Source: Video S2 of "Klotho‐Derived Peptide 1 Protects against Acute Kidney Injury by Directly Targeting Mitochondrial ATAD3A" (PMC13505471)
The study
The authors test KP1, a 30-amino-acid peptide from the human Klotho protein, in mouse models of acute kidney injury and in cultured kidney tubule cells injured with cisplatin (CDDP, a nephrotoxic chemotherapy drug) or hypoxia/reoxygenation, with a focus on mitochondria.

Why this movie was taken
It follows living HKC-8 cells (human kidney proximal tubular epithelial line) exposed to cisplatin together with KP1; a companion movie, Video S1, shows cisplatin without KP1. In the general protocol, KP1 (10 µg/mL) is given 1 h before cisplatin (7 µg/mL). Imaging is label-free live-cell microscopy with a 40× objective: greyscale, no dye or fluorescent marker. Single panel. The legend says arrows mark mitochondria. The printed clock runs from 00:00:00 to 37:20:00, apparently h:min:s (legend: 0-36 h). Many file frames are repeats. Scale bar 20 µm. It is not stated whether clock zero is the moment of cisplatin addition.

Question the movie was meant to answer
What do the mitochondria of cisplatin-exposed cells look like over time when KP1 is present, and does their shape change?

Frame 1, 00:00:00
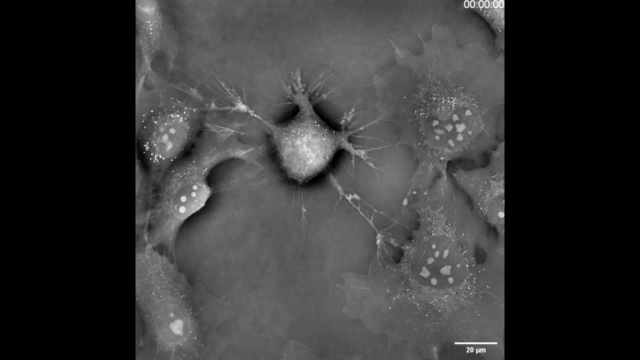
These are human proximal tubule cells, whose counterparts in the kidney burn large amounts of mitochondrial ATP to drive solute reabsorption. Mitochondria normally balance fusion against fission, and in other work cisplatin, which damages nuclear and mitochondrial DNA, tips tubule cells toward fragmented, swollen mitochondria and death. The experiment asks whether mitochondria keep their shape under cisplatin when KP1 is present.

At the start, the broad, flat cells look alive and well attached, with thin lamellae and intact nuclei holding dense nucleoli. In the enlarged cell, fine, short-to-elongated threads crowd around the nucleus and extend outward. These are most likely mitochondria, and they show no obvious general swelling or fragmentation. The brighter round dots among them are probably lipid droplets or lysosomes, since contrast here comes from optical density and not from a marker.

The cells are not uniform. One is rounded and thick, tethered by branched processes and fine fibres that reach toward its neighbours; it may be entering or leaving division, or retracting under stress, and its thickness hides its mitochondria. Another has compact, spherical nucleoli, unlike the irregular ones nearby, possibly nucleolar stress, but a single frame cannot link this to cisplatin, whose addition time is unstated.

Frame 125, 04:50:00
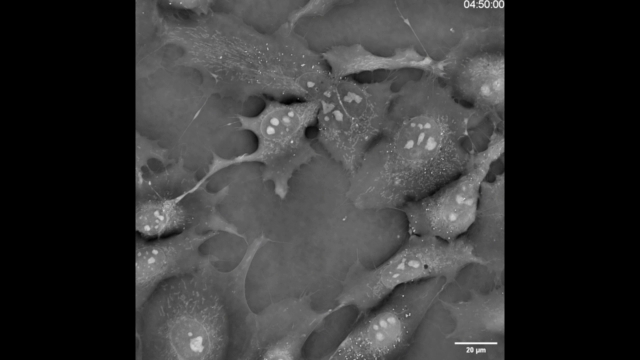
The cells are still dividing, migrating and respreading, so energy-demanding cytoskeletal work continues. The thick cell was in mitosis: a dense plate crosses it at 00:10, two dense masses lie apart at 00:20, and at 00:30 it has split into three bodies. The third rejoins one daughter by 00:40, so this was either a tripolar cleavage or a pinched-off arm. That daughter respreads with two separate nuclei by 01:10-01:40, while its sister has one. Cytokinesis was therefore incomplete on one side; viable multipolar mitoses are known in cancer cells (PMC13325660), but whether cisplatin caused this one is unknown.

A cell at the left edge becomes a sphere without nucleoli by 03:00, and two nucleated cells lie there by 04:00, probably a second division. Another cell that balls up around 03:20 keeps its nucleoli and a small vacuole and flattens as one cell by 03:50, so that was contraction.

The cell with spherical nucleoli elongates and crawls; its nucleoli deform only while it is stretched.

Flat cells show presumed mitochondria as aligned threads or short rods, without obvious general swelling or fragmentation.

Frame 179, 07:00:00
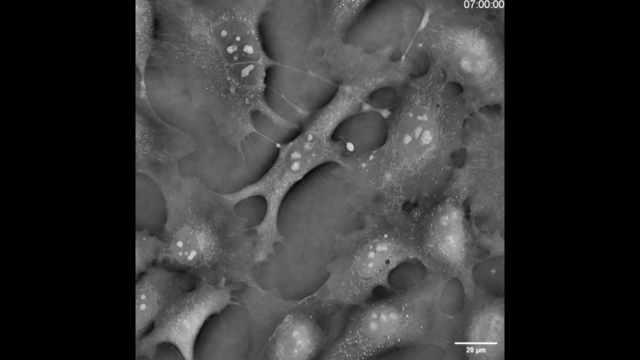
The tubule cells are rearranging quickly, which shows that actomyosin contraction and adhesion turnover still work. The binucleate daughter of the first division withdraws its outlying lobe between 05:10 and 06:10, carrying its second nucleus back toward the body with the aligned threads. The lobe narrows to a granular tail and then to fine fibres and, by 06:30-07:00, bead-like remnants. These are probably membrane left at old adhesions, so local retraction explains them better than cell death.

The neighbour with round nucleoli stretches through the vacated space, and its nucleoli stay compact, so nucleolar stress remains possible.

At the lower left, a flat cell with radiating mitochondria and one large nucleolus rounds abruptly after 06:00 into a fibre-tethered ball without a readable nucleus by 06:20. It is rough-edged at 06:40 and spread and branched by 07:00. Rounding and respreading within about an hour fits mitosis better than stress contraction, but the cell lies against the edge of view and no sister is seen.

Presumed mitochondria remain as threads and short rods in flat cells. They look more granular where cytoplasm is crowded, probably from compaction, and no general swelling is evident.

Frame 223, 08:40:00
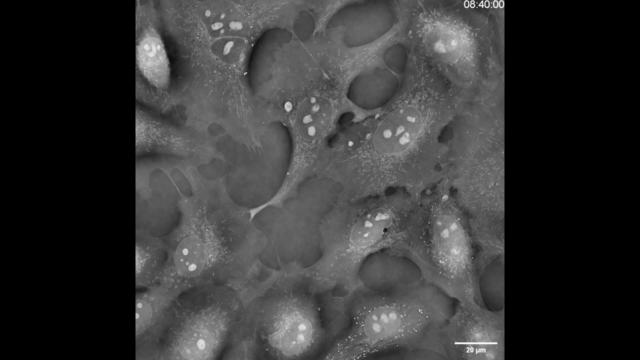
The tubule cells are trading long, tense shapes for broader, flatter ones, so adhesion and cytoskeletal remodelling remain active. The stretched cell with round nucleoli thins and pulls in its side process between 07:30 and 08:20, narrows its main tail, and spreads around a now clearly outlined oval nucleus. This fits migration followed by respreading. Its binucleate neighbour sends a lobe toward it, then spreads a fringed lamella, with threads aligned along the extension, probably mitochondria carried along microtubules. Both of that neighbour's nuclei keep complete boundaries, so it tolerates having failed to separate them.

A thinning fibre between these cells beads up by 07:50, leaving a round body beside the spreading cell, probably pinched-off membrane. The lower-left cell flattens, and from 07:10 its nucleus is readable again, with one prominent nucleolus and several small ones. Nucleoli reassemble in this way after mitosis, so division stays likely although no sister is in view.

As cytoplasm thins, presumed mitochondria resolve as short rods and threads around several nuclei. The rods alone do not show new fission, and general swelling is not evident.

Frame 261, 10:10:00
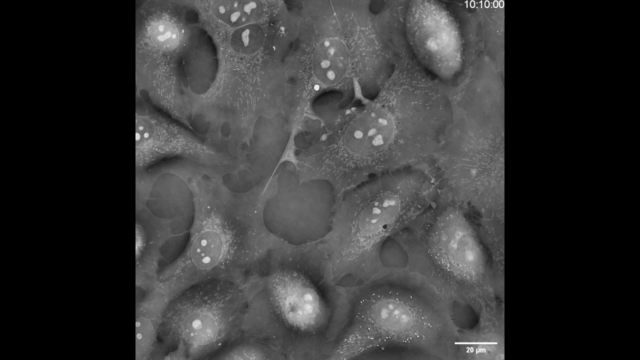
The tubule cells are migrating and closing cell-free gaps, so their protrusion and contraction machinery is still working. The cell with round nucleoli carries its nucleus nearly 30 µm away from its old tail in 90 minutes. Its tail thins by 09:20, refills with cytoplasm by 09:40, then withdraws by 10:10, leaving a taut fibre; its rear adhesion is probably resisting before release. The round body travels with this cell, so it is likely attached or taken up, not simply shed as I suggested.

The binucleate cell's lamella meets that cell and closes the gap between them, while the compact spindle cell beside it flattens. In these spreading cells, mitochondria fan out as separate short rods and threads. They look shorter than the earlier aligned column, but dispersal or fission could explain this; swelling is not evident.

The upper-right cell instead contracts into a thick, smooth-edged oval with blurred nucleoli. Mitotic entry or stress contraction are both possible.

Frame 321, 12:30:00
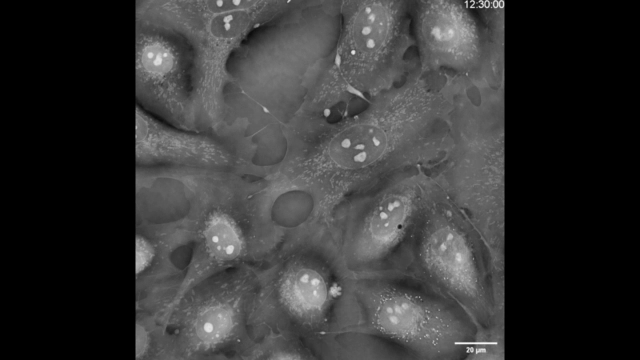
The tubule cells' cohesion is being outpaced by their migration, as gaps open in one place and close in another. The cell with round nucleoli frees its tail by 10:50 and moves on with its round body. It parts from the binucleate cell, whose side compacts into a column of aligned mitochondria, and a gap about 55 µm long opens, mostly by 11:20. The central cell meanwhile spreads along a diagonal band of separate short rods, and the gap below it shrinks from about 35 to 20 µm.

The upper-right cell reflattens around one intact nucleus, so stress or motile contraction now fits better than mitosis. A thick lower cell carries a hollow, vacuole-like space against its nucleus until 11:30. The hollow is gone by 11:40, just as lumps push out at the adjacent edge, and they lie outside by 11:50-12:00. Its nucleus stays smooth, so discharge of vacuole contents is likelier than apoptosis.

Between 12:00 and 12:30 the cell at left contracts, crowding granular mitochondria around its nucleus. Compaction can explain this, though fragmentation there cannot be excluded; flat cells keep rods without obvious swelling.

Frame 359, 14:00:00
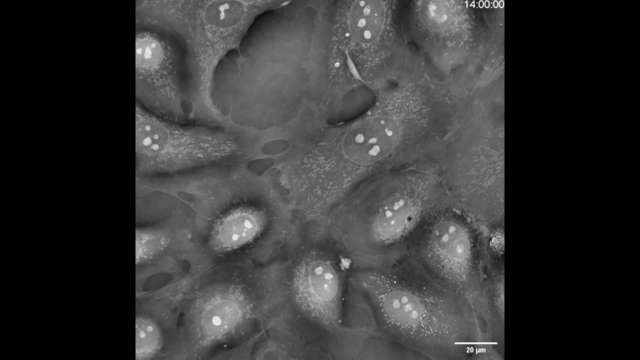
The tubule cells are both sealing and tearing their sheet, so lamellar spreading and rear contraction continue side by side. The central cell and its neighbours advance over the gap between them, closing about 20 µm of bare surface mostly by 13:20-13:40. In contrast, the upper gap enlarges as its bridging fibre detaches by 13:10-13:20 and withdraws, probably under tension.

The contracted cell at left loses its trailing process, moves about 8 µm, roughly half of it shared with its neighbours, and becomes a smooth oval while its nucleus and nucleoli turn together. Its nuclear boundary remains intact, so motile contraction is likelier than mitosis so far. Its mitochondria stay too crowded to judge.

The previously blebbing lower cell thins, revealing an intact nucleus and perinuclear rods, while the lumpy cluster stays beside it without new blebs. That strengthens local expulsion over apoptosis. Another lumpy body, visible at the right edge by 13:30, could be dying-cell material, but its source is unseen. The central cell's mitochondria spread as short, separate rods without evident swelling.

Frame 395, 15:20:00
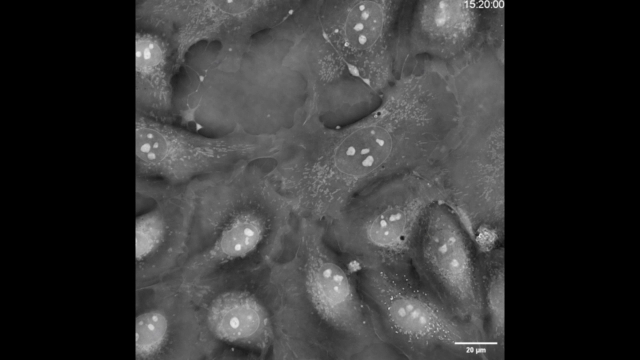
The contracted oval cell is respreading, which settles its case: its nuclear envelope and nucleoli persist throughout, and by 15:10 short rods reappear around the nucleus as the cytoplasm thins. Motile contraction therefore explains it better than mitosis, and its earlier granularity was at least partly crowding.

The central cell's mitochondria gather into a denser cluster on the side away from the upper gap by 15:10-15:20, and some look like longer, curving threads. Their typical length stays about 1.6-2.0 µm throughout, so this is rods crowding and lining up as the nucleus shifts about 6 µm, roughly half of it with the whole sheet, and not clear fusion.

The upper-left cell moves off and withdraws its arm, widening the gap and leaving beaded retraction fibres, while smaller gaps nearby close. The formerly blebbing cell extends a process lined with mitochondria, and its lumpy cluster moves along with it. The cell at right thickens into a spindle with a blurred nucleus but visible nucleoli; stress or motile contraction are both possible.

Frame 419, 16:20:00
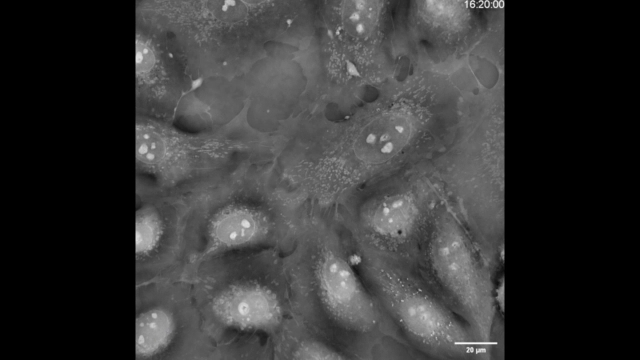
The central cell's mitochondria stay short: they look more like packed small rods and grains by 16:20, but their typical length remains about 1.6-1.9 µm and that frame is softer in focus, so no fission step is shown. Its nucleus meanwhile shifts about 10 µm the other way, away from this cluster, and the individual rods are not obviously swollen.

The sheet is largely resealing. The roughly 30 µm gap beside this cell narrows fastest from 15:30 to 15:50, leaving two pockets, while lamellae subdivide the larger upper-left gap. Tension persists, as parallel retraction fibres appear at the central cell's lower edge and a new gap opens to its upper right.

The spindle cell at right flattens with its nucleoli preserved, favouring reversible contraction. The lower-left cell with one large nucleolus thickens instead, and its perinuclear organelles are stouter than before, including in sharp frames at 15:40-16:10: about 40% of its bodies are now wider than 1.3 µm, against about 15% near 8-9 h. Focus alone therefore cannot explain the rounding; crowding or early swelling could.

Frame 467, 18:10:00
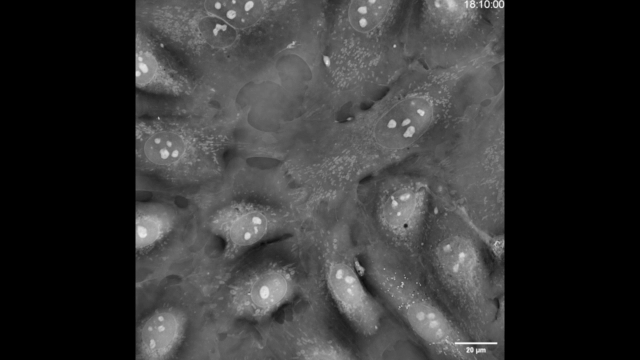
The tubule cells' mitochondria now behave differently from cell to cell. In the lower-left cell with one large nucleolus, perinuclear bodies show as oval or ring-like profiles with paler centres from about 16:30, and become plainer and better separated by 17:50, beside ordinary short rods. The nucleus is sharp again from 16:30, so blur alone does not explain their roundness. Swollen or looped mitochondria are possible; spherical mitochondria form under oxidative stress in neural cells (PMC5320486), but vesicles can look similar here. The cell is still motile: its nucleus moves about 11 µm, part of it shared with neighbours, and by 18:10 rods fringe its leading side while rounder bodies remain behind.

The central cell's packed cluster instead spreads into aligned short rods by 16:50-17:10 as its nucleus advances about 12 µm, so its granular look was crowding and soft focus.

Lamellae seal the left part of the upper-left gap by about 17:10, while smaller gaps open below it. The spindle cell at right shortens with intact nucleoli. The sheet stays contractile, with no new cell death evident.

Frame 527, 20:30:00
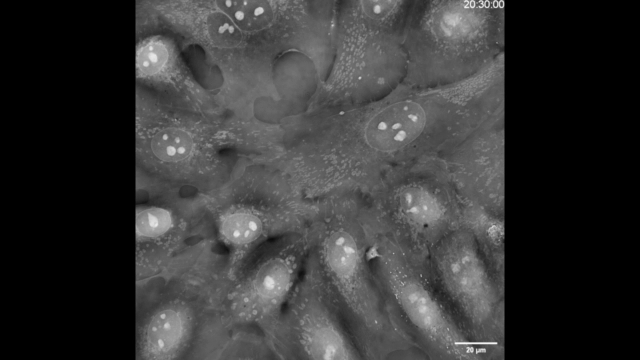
In the lower-left cell with one large nucleolus, the change has persisted for over two hours. By 20:30 many bodies behind the nucleus are discrete round or ring-like profiles, some 2-3 µm across, and others flank its front. Spreading separates them without restoring rods, so crowding alone is now a weak explanation. Swollen mitochondria are plausible, perhaps from membrane-potential loss or osmotic water entry, but vacuoles or enlarged lysosomes look similar without a marker. The cell still moves, so any injury is not yet disabling.

Its neighbours differ: the central cell keeps short rods, which gather along its upper-right arm into a dense aligned band from 19:40, probably ordered by the narrowing cytoskeleton. The once-blebbing cell's nucleus advances about 12 µm, trailing small rods and grains.

Lamellae seal the slit left of the central cell between 20:00 and 20:30 and partly fill the upper-left gap, while contraction of the upper-left edge cell accompanies a new gap beside it. No death is evident.

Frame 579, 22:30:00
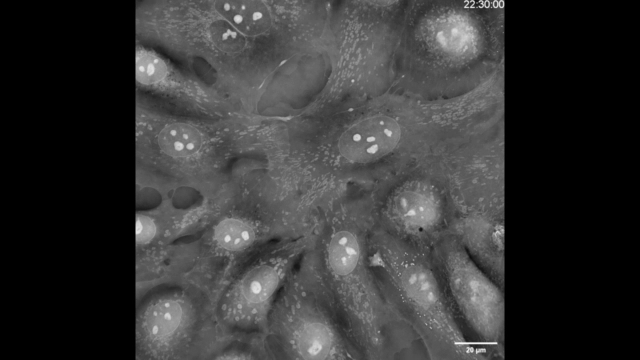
In the lower-left cell with one large nucleolus, the abnormal organelles persist without spreading evenly. Behind the nucleus, round and ring-like profiles remain for two more hours. Ahead of it, where the cytoplasm narrows, stout ovals and short rods line up by 22:10-22:30 where rounder bodies sat before. Local stretching, or recovery of shape, could explain this. Such intermediates favour swollen mitochondria over vacuoles, though replacement by other organelles is possible.

The central cell's nucleus reverses and moves back about 13 µm, and its dense upper-right band loosens into aligned, separate rods, so that density was largely crowding. On the side the nucleus is approaching, however, some mitochondria become stout ovals or rings in a cluster at 21:10-21:50, so mild rounding is not confined to one cell. The upper-right cell and the one below the central cell thicken into rounded forms ringed by grains, most clearly from 21:50; their nucleoli remain visible, fitting contraction so far.

Lamellae seal the lower lobe of the upper gap by about 21:50, while the gaps at left widen, one from about 9 to 14 µm. The sheet stays mechanically active, with no death evident.

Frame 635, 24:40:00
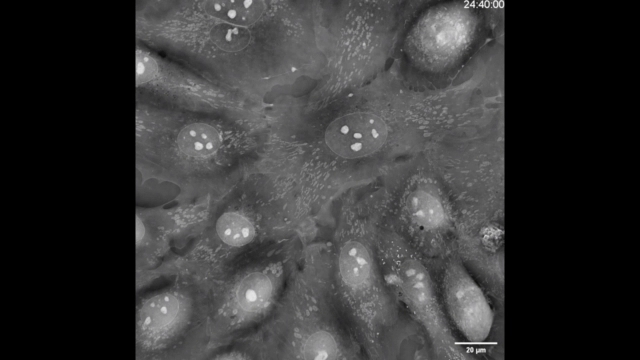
Rounded organelles persist in the lower-left cell with one large nucleolus. Ahead of its nucleus, where I suggested rods might signal recovery, round and ring-like profiles cluster by 22:50 and remain at 24:40, so that realignment was transient. Stout ovals also lie in the cytoplasm to its right and rounder profiles in the cell above, so possible swelling may not be confined to one cell. The central cell still keeps separate, aligned short rods, which argues against uniform failure.

The cell below it partly respreads, and its grains disperse around an intact nucleus, supporting contraction over mitosis. In contrast, the right-hand spindle cell rounds into a smooth oval between 24:00 and 24:20, with a nucleolus still visible. The upper-right cell enlarges into a thick oval, and its nucleoli become unreadable from about 23:30; mitosis, stress contraction or thickness alone could explain this.

Lamellae reduce the upper gap to a slit, mostly by 23:30, so protrusion continues. The lumpy body at right moves further into view; it is probably debris, its source unseen.

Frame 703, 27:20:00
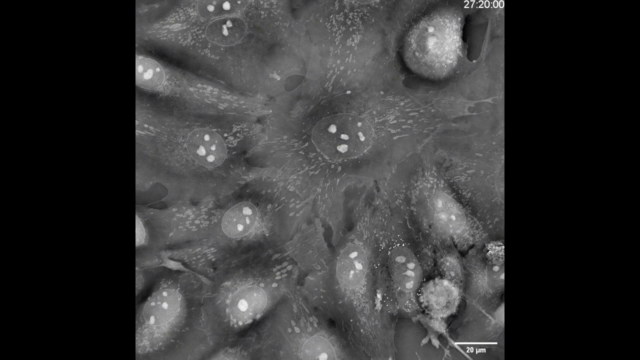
The right-hand oval cell divides, so at least one cell still commits to mitosis after more than a day on the clock. Its nucleolus is readable until about 25:30; by 25:50-26:00 it is a sphere about 25 µm across with no readable nucleus, and by 26:20 it has cleaved into two joined lobes held by taut fibres. By 27:20 the smaller, upper body flattens and shows a nucleus-like outline with dense spots, while its partner remains a rough, tethered ball. Slow respreading or early death could explain that asymmetry; chromosomes were not resolved.

The upper-right thick cell shows nucleoli on and off from 25:00 and clearly by 27:20, so contraction now fits better than mitosis. A gap opens beside it by 27:20, probably from its pull.

Ahead of the one-nucleolus cell, stout parallel rods replace the ring-like cluster from about 26:00, while round bodies persist around its nucleus. Shape recovery or replacement are both possible. The central cell's mitochondria, about 1.6 µm long in earlier hours, now average about 1.9 µm and align along its upper-right arm as its nucleus shifts about 5 µm the other way; net fusion or better alignment could do this.

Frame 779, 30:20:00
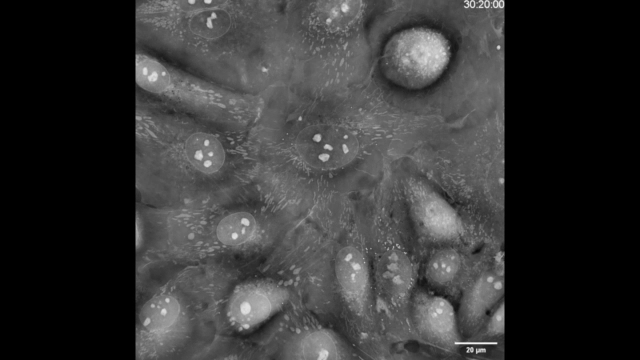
The right-hand division now looks complete, with both daughters alive, so my suggestion of early death in the rough ball was wrong. That daughter becomes a smooth oval by 27:50, shows nucleoli by 28:50 and flattens further by 30:20. Its sister's small nucleolar spots give way to about four compact nucleoli inside a rounder nucleus, as expected when nucleoli reassemble after mitosis. The neighbouring cell's nucleoli instead become broad, irregular and paler, clearly by 29:50; early mitosis, stress or focus could explain this.

Lamellae seal the upper-right gap by about 28:20, the left-edge gap by 29:40 and most slits below the central cell. The upper-right cell rounds into a thick dome with unreadable nucleoli, which reopens mitosis as a possibility alongside contraction.

The one-nucleolus cell contracts into a teardrop, crowding its organelles. Stout ovals persist around it and in the cell above, but fewer of its visible bodies are wide: about 24% exceed 1.3 µm, against about 40% at 21-22 h. Shape is probably recovering in part, though thickness hides some organelles. The central cell keeps separate rods as its nucleus shifts about 8 µm.

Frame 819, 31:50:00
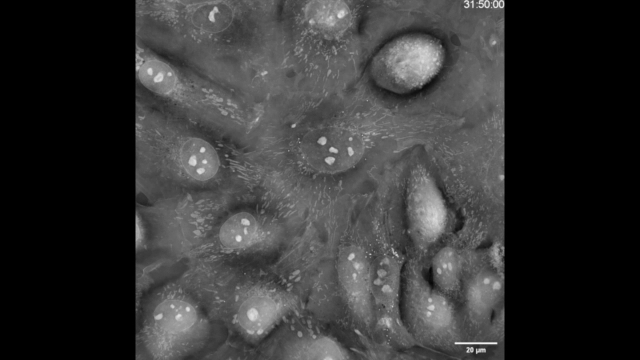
The post-mitotic daughters at right keep rebuilding their attachments. The lower one flattens, mostly from 31:00, spreads toward the cell with pale nucleoli and shows a clearer nuclear outline by 31:30. That neighbour's nucleus narrows by roughly a quarter, probably squeezed as its own cytoplasm is confined. Its four or five irregular nucleoli persist throughout, so my suggestion of early mitosis now looks unlikely; nucleolar stress remains possible. The thick cell above the daughters contracts into a narrower, turned spindle, and a gap opens along its flank from about 31:20, suggesting its pull exceeded local adhesion.

The upper-right dome stays rounded without dividing. Contraction or delayed mitosis could explain this, since its chromosomes cannot be read.

The one-nucleolus cell respreads, yet round bodies and stout ovals remain beside it, and ovals persist in the cell above. Crowding therefore does not explain them. The central cell still carries slender rods, densely parallel along its arm by 31:00-31:20, so possible swelling remains uneven between cells.

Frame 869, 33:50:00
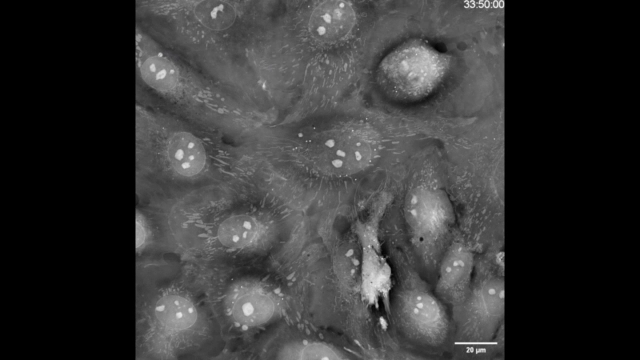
The cell with pale nucleoli most likely dies here, the first convincing death in this movie. Its nucleus and broad nucleoli are still readable at 33:40, after a gap has opened along its flank. By 33:50 it has collapsed into a dense, ragged mass with torn-looking fibres and no readable nucleus. Shrinkage within about 10 minutes fits apoptosis better than swelling and lysis, although sudden loss of adhesion may add to its speed, and the jagged outline argues against mitotic rounding. The small dense body left below it lies where the lumpy cluster expelled by its neighbour long before had come to rest, so it need not be a fragment of this cell. Its pale nucleoli may have been cisplatin-related stress, so the nuclear narrowing I attributed to squeezing could have been early injury. Its mitochondria were too poorly resolved to show whether they failed first.

Death stays local. The thick spindle beside it flattens, exposing nucleoli by 33:10 and the same small vacuole it has carried since early in the movie; both daughters persist. The upper-right dome remains undivided. The central cell keeps slender rods, while stout ovals and a few round bodies persist in and around the one-nucleolus cell, so mitochondrial shape remains uneven.

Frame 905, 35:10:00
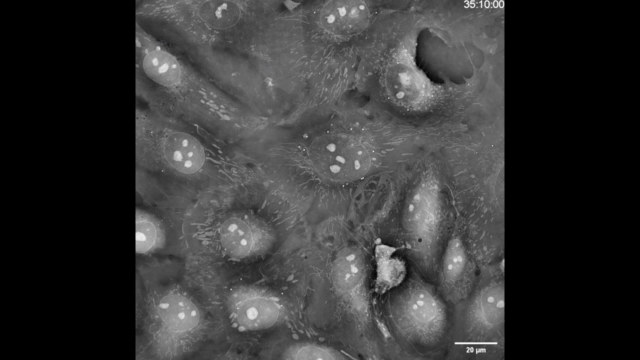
The dying cell keeps compacting and does not recover, which supports death over reversible contraction. By 34:00 its body has shortened into a dense, rough mass. From 34:30 its upper arm thins into flat ribbons, which become a meshwork by 35:00, probably membrane and adhesion remnants. The small dense body below, probably the old lumpy cluster, stays put. Shrinkage still fits apoptosis, although no nuclear fragments are resolved. The adjacent cell at its left is intact and its nucleus becomes easier to see; the spindle and both daughters also survive, so death remains local.

The upper-right dome finally flattens without dividing. A nuclear boundary and nucleoli emerge by 34:40-35:10, making contraction much likelier than delayed mitosis. The gap at its edge widens to about 30 µm, suggesting that tension outpaced adhesion there.

Mitochondrial shape still varies. Slender rods remain in the central cell, and the four-nucleolus cell at left shows longer, wavy threads beside its nucleus by 35:10, from fusion or better alignment in focus. A few stout ovals persist near the one-nucleolus cell, but most of its visible mitochondria are now rods, so possible swelling there has eased without fully resolving.

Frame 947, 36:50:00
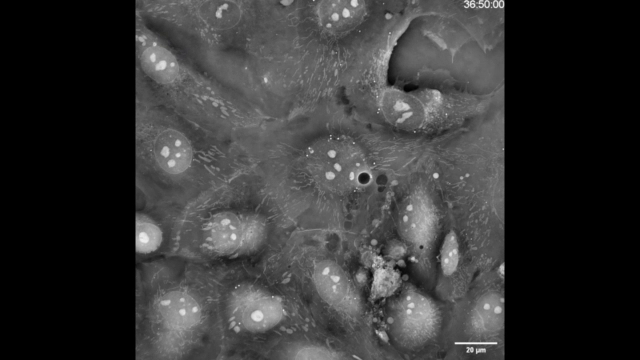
The dying cell now breaks up, strengthening the case for apoptosis. By 35:30-35:40 its shrunken body bears thin, branched and beaded strands. By 36:00 round bodies several micrometres across surround it, and by 36:50 some lie among its neighbours. These are probably apoptotic bodies; uptake by neighbours is not visible. The flanking cells keep their nucleoli, although the one below thickens.

The central cell's margin develops sharp-edged, low-density spaces beside its nucleus, on the side where the dying cell's arm had withdrawn. They are small at 35:20-35:50, widen at 36:10, become irregular lobes by 36:30, and leave one smooth sphere about 6 µm wide by 36:50. Their place favours intercellular clefts that are engulfed or round up as the central cell reseals; an internal vacuole is also possible. Its mitochondria remain slender rods, so the spaces are not accompanied by obvious mitochondrial swelling.

The upper-right gap widens to about 50 µm as the adjoining cell moves and flattens, exposing a sharp nuclear boundary. A few stout ovals persist near the one-nucleolus cell, so mitochondrial shape remains uneven.

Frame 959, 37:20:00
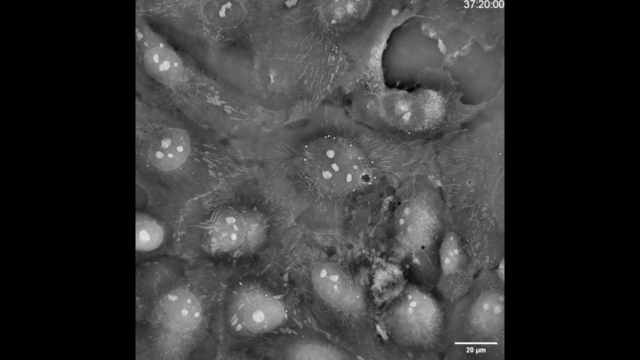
The central cell's fluid space is collapsing: the roughly 6 µm sphere starts shrinking by 37:00 and is a crenated remnant about 4 µm wide by 37:20. Fluid loss from a vacuole or a closing cleft could do this. Either way, the space was transient, and the nearby mitochondria remain slender rods.

The upper-right cell thickens again, massing granular cytoplasm beside its nucleus, while a thin lamella advances into the gap below and the gap's lower right side opens further. Contraction and protrusion therefore still compete. The dying cell stays a ragged mass; its round bodies are less distinct, but a focal shift toward the cell base prevents calling this uptake. That shift may also explain the longer threads now seen above the central cell and over the cell at its lower left.

A few stout ovals persist around the one-nucleolus cell, though far fewer than at its worst around 20:30-22:30. The movie thus ends with most cells alive and mitochondrial shape uneven but mostly rod-like; from this field alone, KP1's contribution cannot be told.

